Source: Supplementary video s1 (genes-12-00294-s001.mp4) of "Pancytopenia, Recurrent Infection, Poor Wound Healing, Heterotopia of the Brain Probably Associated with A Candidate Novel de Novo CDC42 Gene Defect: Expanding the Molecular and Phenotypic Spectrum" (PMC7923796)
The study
The authors describe one patient with a de novo heterozygous missense variant in CDC42 (c.101C>A, p.Pro34Gln). CDC42 is a small Rho-family GTPase. They grow fibroblasts from the patient's skin biopsy and test them beside normal human foreskin fibroblasts (Hs27) in culture.

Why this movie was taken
It is an in vitro wound healing assay. Cells are seeded in a two-well culture insert, and removing the insert leaves a cell-free gap of about 500 µm (±50 µm) at 0 h. Left panel: normal cells, green dashed lines; right panel: patient cells, red dashed lines. The lines appear to mark the early gap edges, though the paper does not say so. Greyscale transmitted-light images without a fluorescent marker, 10× magnification, EVOS FL Auto system. The printed clock runs from 1 h to 24 h; frame interval and scale bar are not given. Cells are probably untreated (no added EGF or FGF), but the movie's caption does not state this.

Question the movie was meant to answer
How do the cells at the gap edges behave over 24 h in each panel, and does the gap change?

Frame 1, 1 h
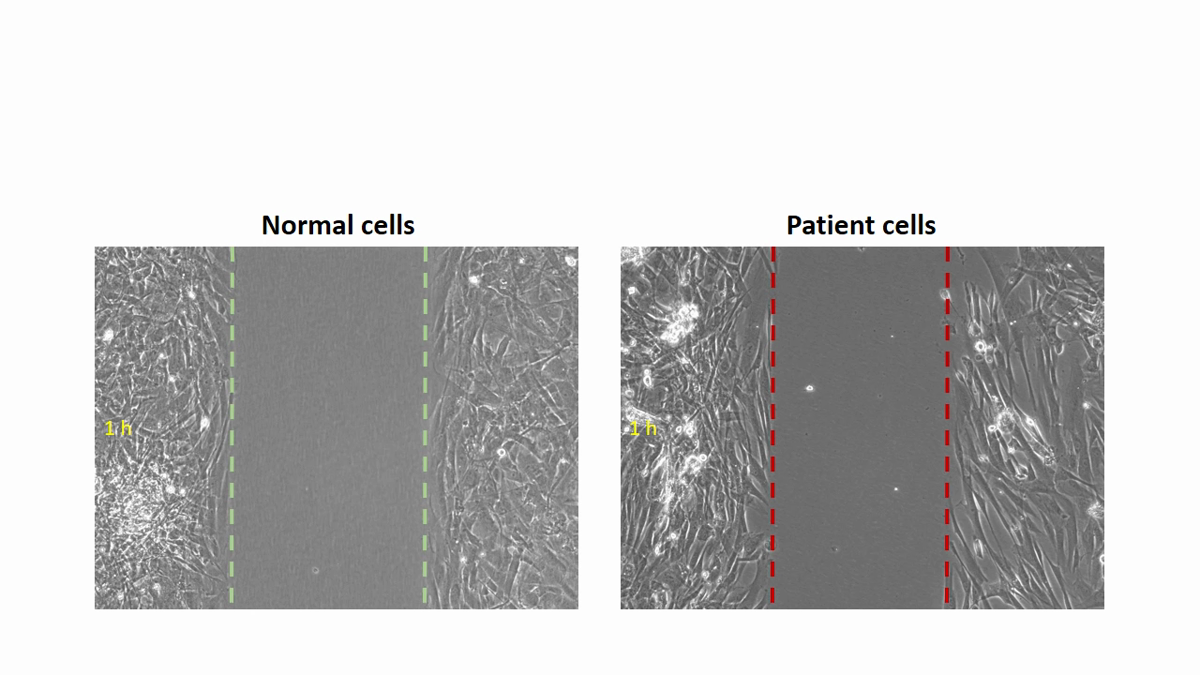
Two dermal fibroblast sheets face each other across bare substrate in each panel, and the experiment asks how well they crawl in to fill it. Lifting out the insert wounds few cells, so the main cue is probably free space on one side. In migrating fibroblasts generally, Rac and CDC42 drive actin protrusion through Arp2/3, new adhesions grip the substrate, and myosin pulls the rear forward. GTP-bound CDC42 also promotes filopodia and, through Par6–aPKC, orients the centrosome toward the gap. Pro34 lies in the switch I region, which contacts effectors and regulators, so the variant could alter protrusion or steering; the movie can show movement but not CDC42 activity.

At 1 h neither population has visibly invaded: both gaps are essentially cell-free, apart from a few small bright bodies, probably loose cells or debris. Many border cells lie along the edge, an alignment probably left by the insert wall, and have not turned into the gap. Normal cells form a dense, flat mat. Patient cells look more spindle-shaped, with clusters of rounded, refractile cells that could be dying, dividing or poorly attached. Uneven density, a slightly narrower patient gap and different donors also complicate attributing later differences to CDC42.

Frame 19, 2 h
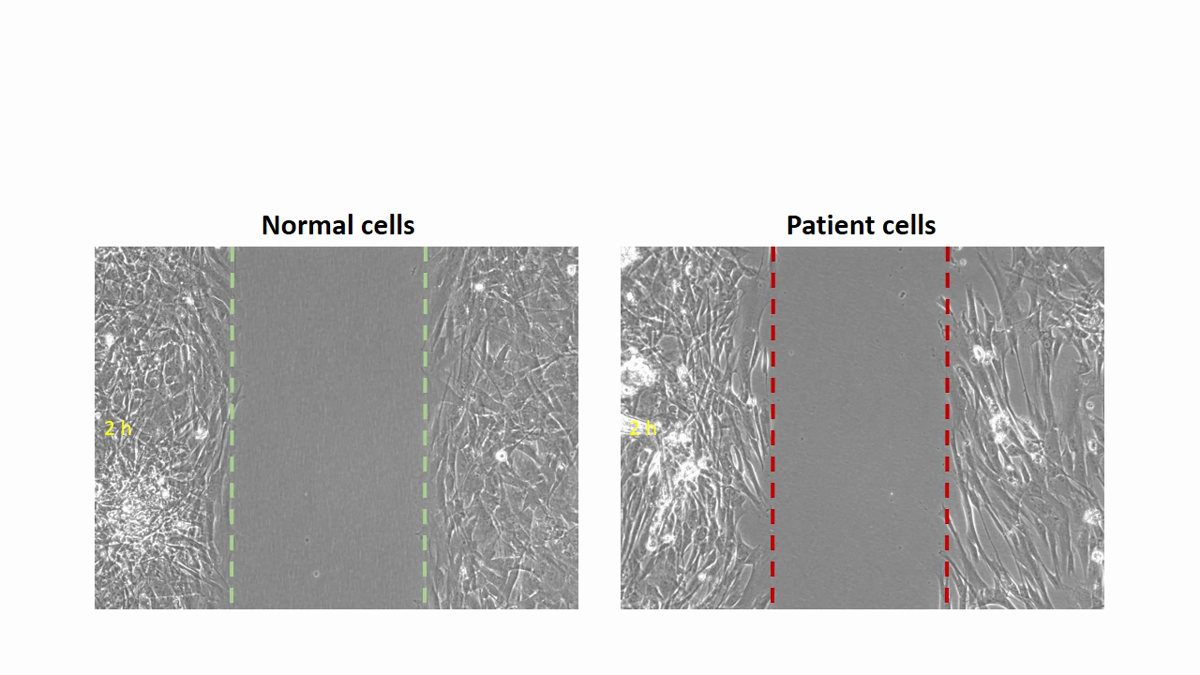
The border cells in both populations are still in the lag before migration, with at most the first probing of free substrate. On one patient edge, a few thin tips now reach or just cross the line. Part of that crossing is only the patient field slipping sideways by about a fortieth of the gap; one lower tip lengthens by a few percent more on its own. At the top of that edge, the cell that was rounded at 1 h is now a short forked tip on the same tail, so it has probably spread. One normal edge shows a similarly slight projection. No cell body has entered either gap, so these tips give no ranking of the two populations.

A lag fits the work a fibroblast must do first: build protrusions and adhesions on the open side and, in fibroblasts generally, reorient its centrosome over hours. Most border cells still lie along the edge, so any turn toward the gap is not yet visible.

The bright body in the patient gap has gone and the refractile clumps have shifted over a largely stationary sheet, which suggests loosely attached cells or debris rather than migrating fibroblasts.

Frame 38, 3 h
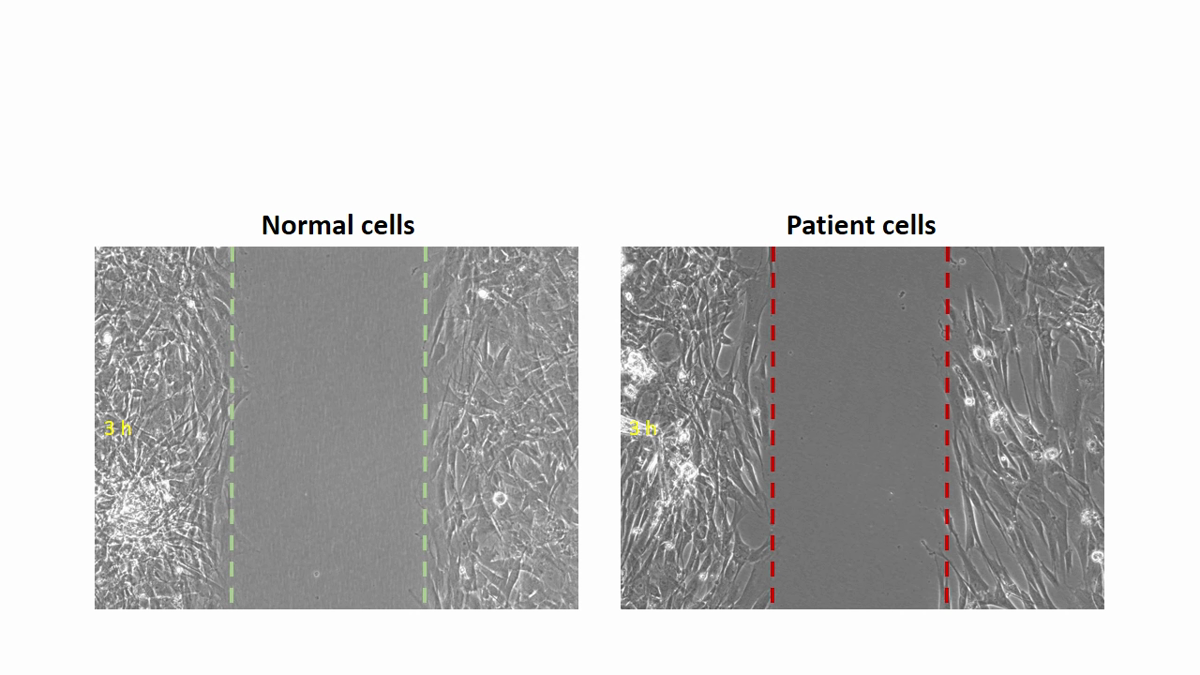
The first border fibroblasts in both populations are now pushing processes onto the free substrate, so the lag is ending cell by cell rather than along a whole front. On one patient edge, a cell near the lower end sends out a slender, forked-looking process reaching roughly a seventh of the way across. Higher up the same edge, the tip seen at 2 h is no longer there, while other small tips stick out further down. One normal edge also carries a thin projection well past its line. Such turnover fits fibroblast exploration, in which actin-driven protrusions persist only if adhesions stabilise them.

No cell body has clearly crossed, and the opposite patient edge has barely moved, so the gaps have not measurably closed. Patient cells can evidently still protrude, although this does not show normal CDC42 function: Rac and the remaining wild-type allele could support it.

Rounded cells have appeared or shifted within the patient sheet; division, detachment or drifting loose cells are all possible.

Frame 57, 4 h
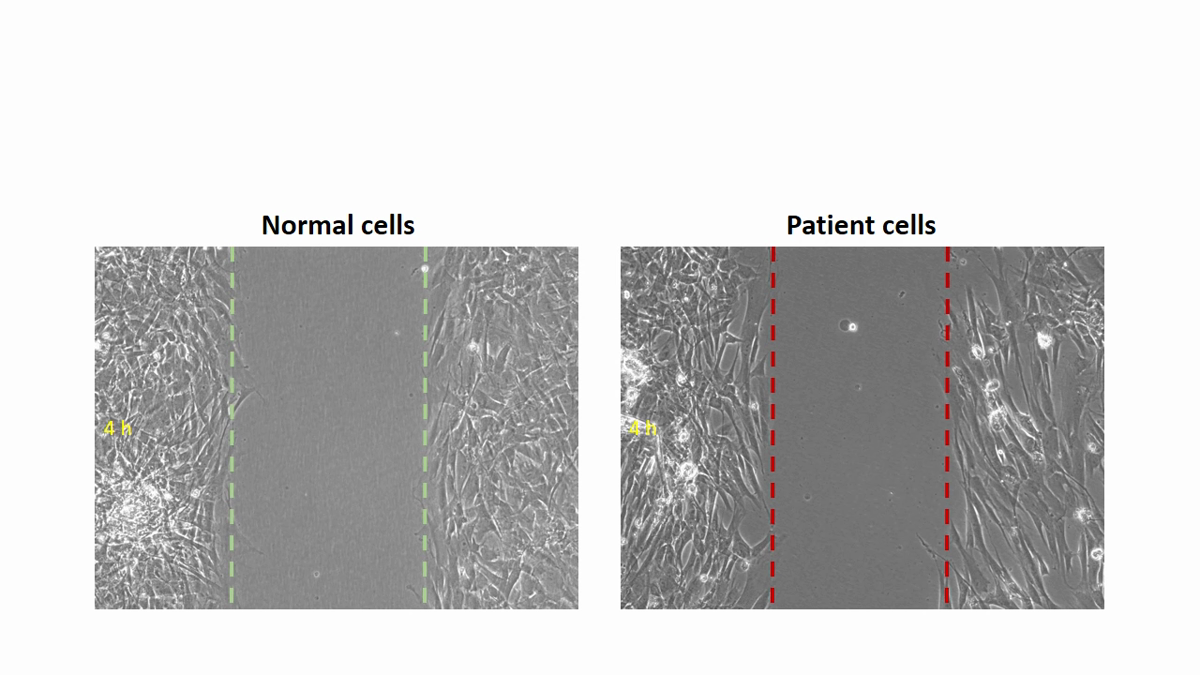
The leading fibroblasts are beginning to hold on to ground they had only probed. On one normal edge, the process seen at 3 h persists and looks broader. It now carries a thin branch reaching almost a fifth of the way across, with a second thin tip just above it. On the patient edge, the slender process near the lower end also remains and has gained slightly, to a similar reach. The opposite patient border, which looked quiet, now shows a very faint, flat margin just past the line near its lower end. Persistence for an hour suggests that new adhesions are stabilising these protrusions, probably by linking actin to the substrate, so that later contraction can pull the body forward. The opposite normal edge shows only fine tips, most border cells still lie parallel to the gap, and neither gap has measurably narrowed. Both populations remain at the same early stage, which gives no evidence yet of a CDC42-related defect.

A rounded normal cell behind the edge has disappeared, by respreading, division or detachment. The bright body newly present in the middle of the patient gap most likely drifted in, since no track of migrating cells leads to it.

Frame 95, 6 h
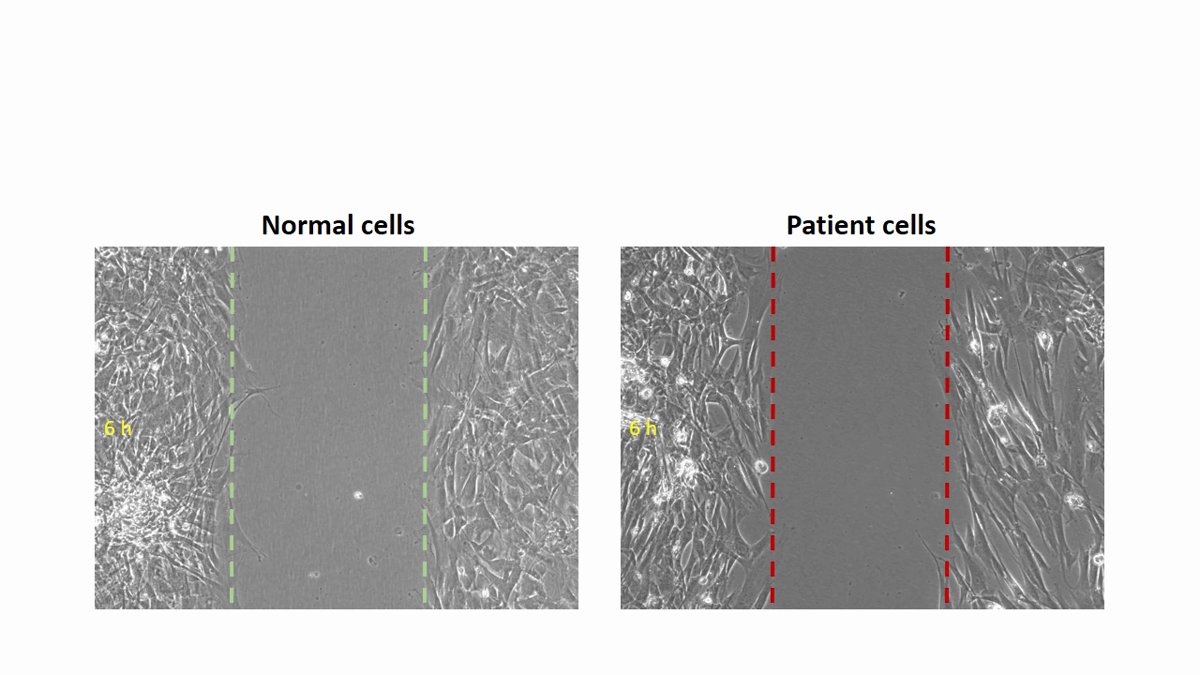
A normal fibroblast has now turned an exploratory process into a branched front. The process that held its place on one border at 4 h first sends a thin lower branch to over a fifth of the gap by 5 h. By 6 h an upper branch has grown out as well, and both reach about a quarter. Further protrusions lie above and below it on the same edge. Branching suggests actin assembly at several competing sites; probably the best-anchored branch will set the direction of travel. The opposite normal edge still shows only short tips.

On the patient edge, the lower process persists but reaches no farther than at 4 h, so it is anchored without net advance. The opposite patient edge has extended a very faint, flat process to about a tenth of the gap, so it too is probing. Normal cells thus have a slight lead, but it rests largely on one cell, and neither gap has closed measurably; this is too little to attribute to CDC42.

The bright body in the patient gap has gone without leaving a spread cell, supporting the drifting interpretation.

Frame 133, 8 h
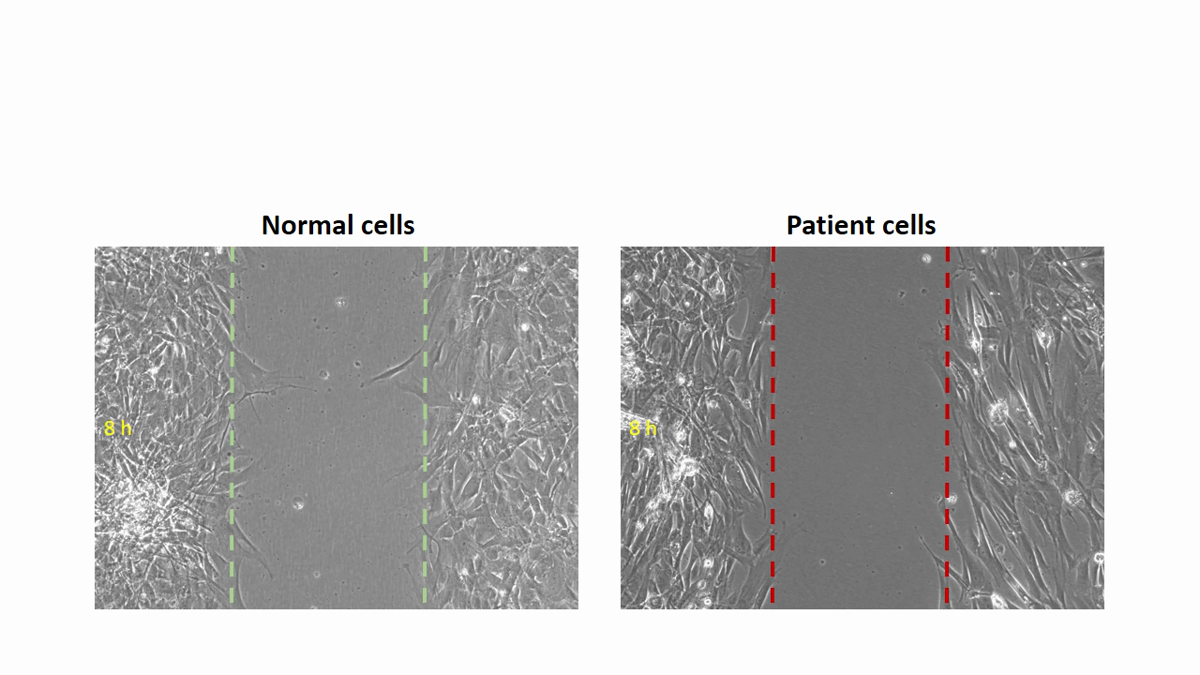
Normal fibroblasts are extending further into the gap, but how far they have come by 8 h is uncertain. At 7 h the branched leader had committed to its upper branch, which reached over a quarter of the way across while the lower branch thinned. On the facing edge a second cell had just pushed a tip about a tenth of the way in. In the picture shown at 8 h, that second cell lies obliquely with its tip a third of the way across, the branched process reaches beyond two-fifths, and many neighbours protrude. Yet both normal sheets behind the edges have also rearranged about as much as in three or four usual hourly steps. The picture is therefore probably from a later time point, and the jump should not be read as one hour of fast crawling.

Patient fibroblasts, whose pictures change evenly, still only probe, but from both borders. The older lower process holds its length. Above it a broad, thin lamella reaches about a sixth of the gap, and on the opposite border the faint process has splayed to about a fifth. No cell body has clearly entered. They therefore protrude without productive advance so far, which is too early to blame on CDC42-dependent polarity or adhesion.

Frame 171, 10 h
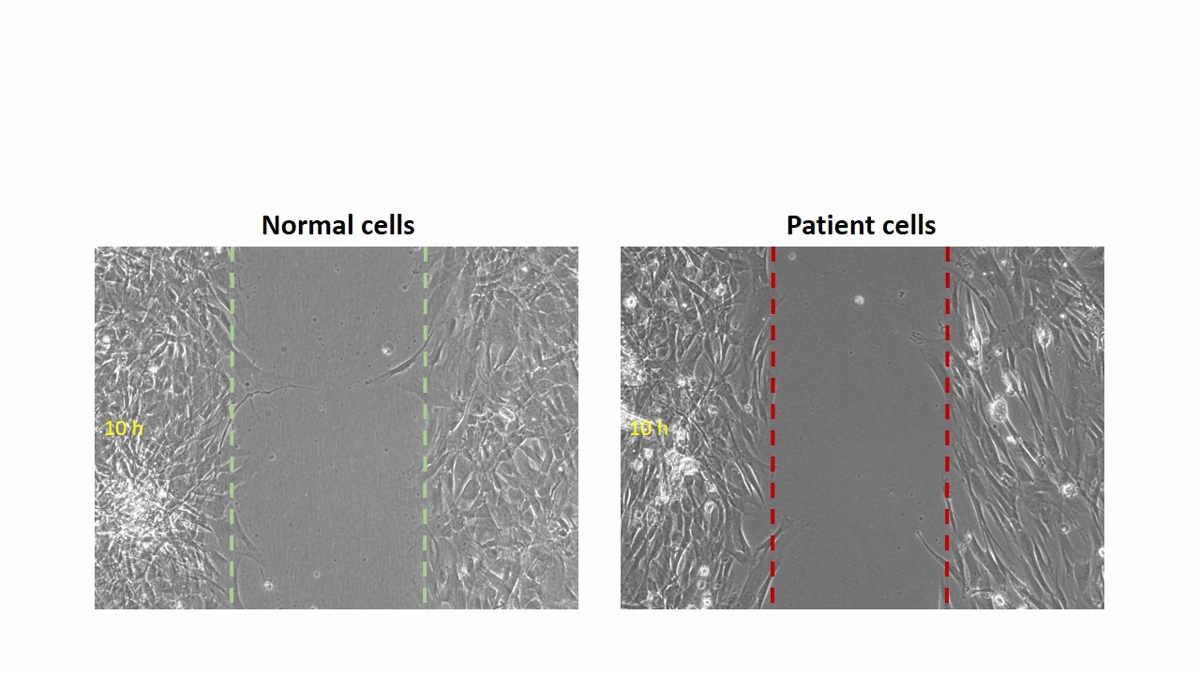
Normal fibroblasts keep lengthening steadily from both borders. The 9 h and 10 h pictures continue smoothly from 7 h, whereas the one labelled 8 h shows longer processes than either, so it was probably out of sequence and no retraction needs explaining. From 7 to 10 h the oblique cell's tip advances from about a tenth to three-tenths of the gap, roughly 30 µm an hour. Its thick part moves in only a little and its rear still reaches the border. The facing process grows from over a quarter to just beyond two-fifths. These cells are thus extending while still anchored behind, probably because front adhesions cannot yet outpull contacts with the sheet.

In the patient culture, the faint process on one border firms into two slender prongs, the longer reaching almost a quarter of the gap. Opposite, a thin stalk ends in a ruffled fan about a fifth of the way across, a sign of active but probably poorly attached membrane, whereas the older lower process holds its length. Patient cells can thus protrude and branch from both borders, which weakens a simple protrusion defect; translocation remains untested, as neither gap has measurably closed.

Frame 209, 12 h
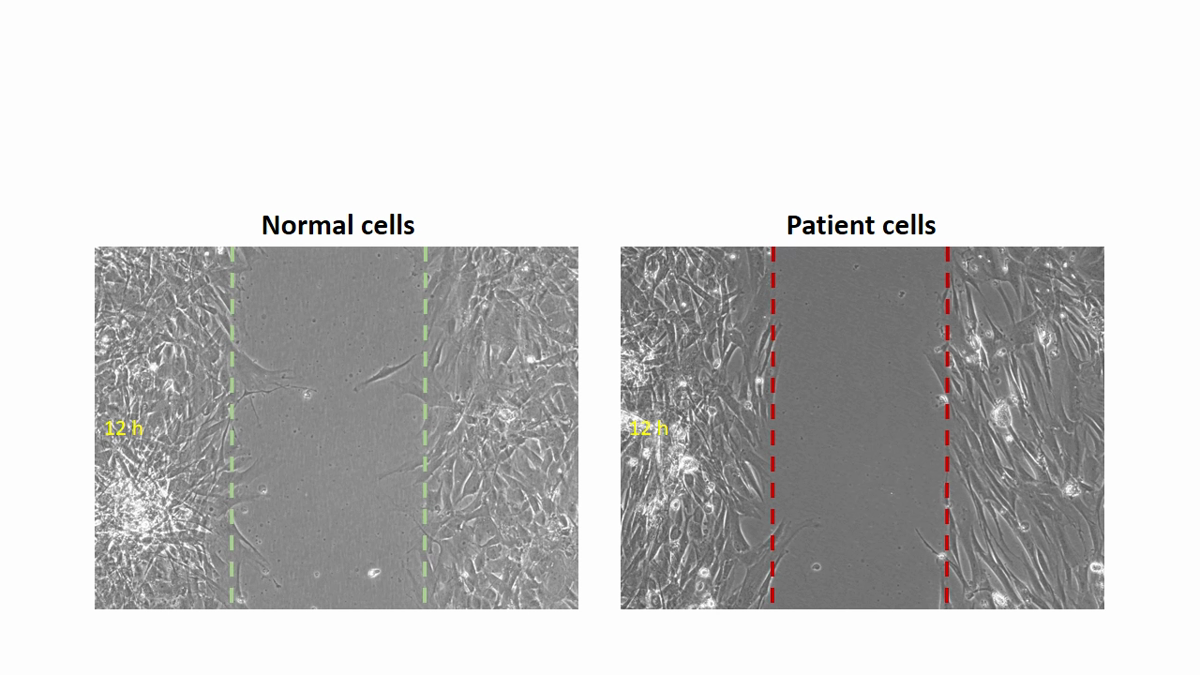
Normal fibroblasts now begin to convert protrusion into body movement. The 11 h normal picture is the one already shown at 8 h, and it fits here, between 10 and 12 h. In this order the oblique leader's tip gains only about a twentieth of the gap, while its thick body advances by a tenth, roughly 50 µm in two hours. Its rear tapers to a thin tail close to the edge, as expected when front adhesions outpull the rear and myosin drags the body forward. On the facing edge, the upper process has broadened into a wedge instead of lengthening, so cytoplasm or a second cell is probably filling in behind the branched tip. Lower down that edge, a slender cell that had angled in for hours lengthens to almost a quarter of the gap, and a fainter process opposite reaches about as far.

Patient fibroblasts keep the forked process and the older lower one with little net gain. The ruffled upper tip draws back and rounds into a refractile knob by 11 h, so its adhesion was temporary; the flat cell beneath it stays spread just past the line. They still form processes, but follow-through now looks weaker, probably from poor adhesion stabilisation or polarity, though donor differences remain possible. Neither cell sheet has advanced as a front.

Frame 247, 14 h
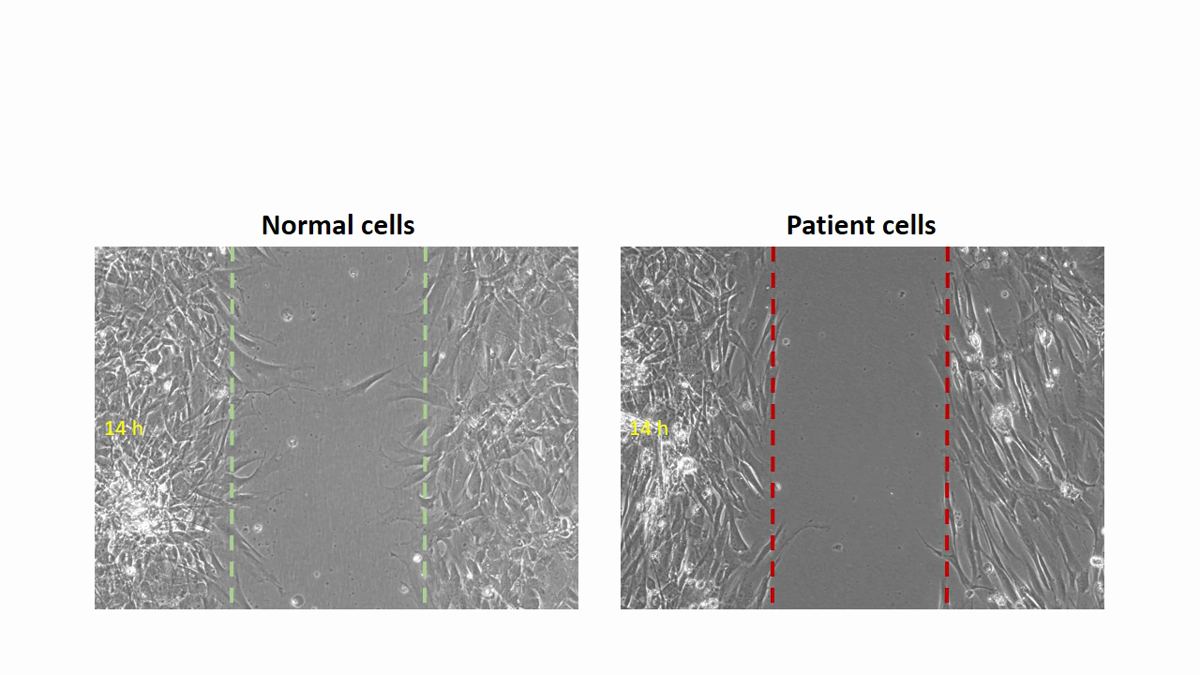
Normal fibroblasts now complete a migration step and bring more neighbours into the gap. Between 12 and 13 h the oblique leader draws in the tail that tethered it near the border, and by 14 h it lies almost wholly in the gap. The body shifts about 30 µm, a plausible fibroblast pace, so the step probably depended on rear adhesions releasing under myosin tension. From the facing edge, long, thin processes now reach to within about a tenth of the gap of its tip. By 13 h clusters of processes also appear lower down both normal borders and mostly persist, so entry is spreading along the edges, probably as cells gain traction on the open side.

Patient fibroblasts add no new invaders. The longer prong of the fork smooths into a slender arc whose tip creeps from just over a quarter to a third of the gap, slow but real progress, while no body leaves the border. The older lower process holds its length, and a short, jagged margin remains at the upper site, so that cell stays partly extended. The contrast is now in follow-through more than protrusion, consistent with altered CDC42-dependent polarity but not proof of it.

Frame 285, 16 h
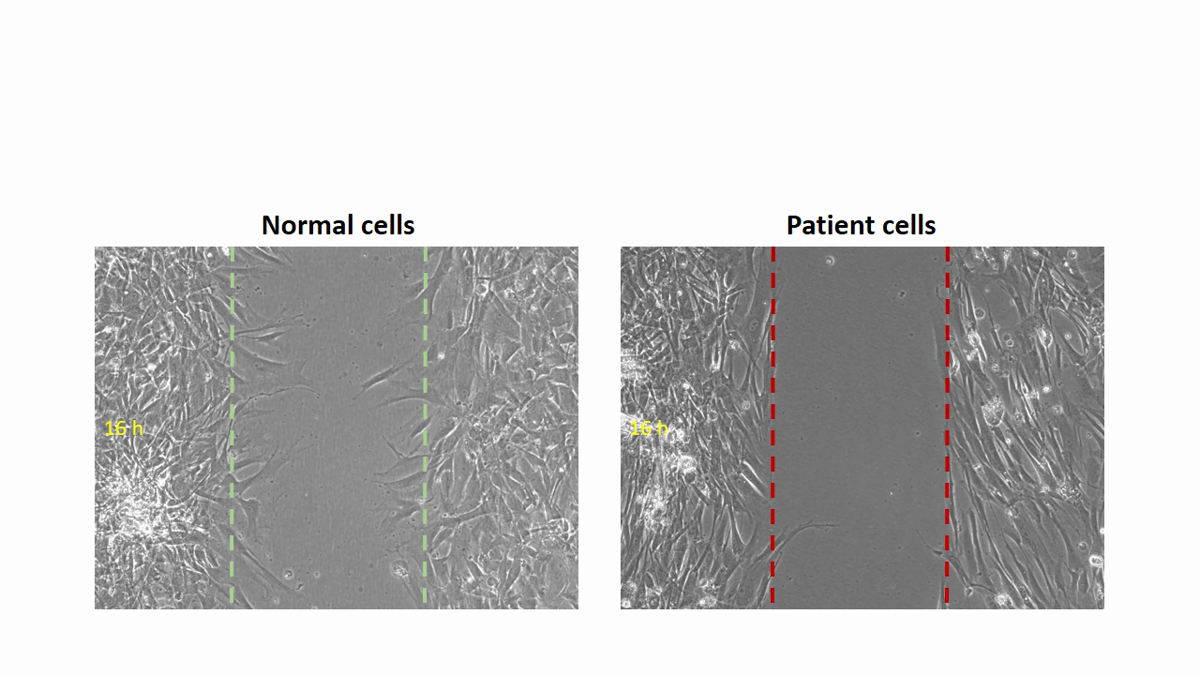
Normal fibroblasts now recruit more border cells into the gap instead of sending one leader farther. On the border facing that leader, several wedge- and spindle-shaped cells enter at the upper site, a new cluster appears above them, and both lower borders carry thicker, crowded processes. Probably cells behind move up as their neighbours advance, so invasion broadens although the middle stays open.

The leader itself reverses. Between 15 and 16 h its tip draws back by about a fifteenth of the gap and its thick body slides some 30 µm toward its own border, while its trailing end again reaches the border region. Its front adhesions have probably given way, or renewed contact at the rear now outpulls them; fibroblasts are known for transient leading protrusions rather than persistent ones [PMC10881163].

Patient fibroblasts keep one thin arc, whose tip creeps on to nearly two-fifths of the way across. Opposite, the lower process has thinned but still reaches about a sixth, whereas the jagged upper margin has become a broad, flat edge lying along the gap. They can sustain a protrusion yet rarely turn it into body movement. Weak adhesion or CDC42-dependent steering could cause this, but donor differences remain uncontrolled.

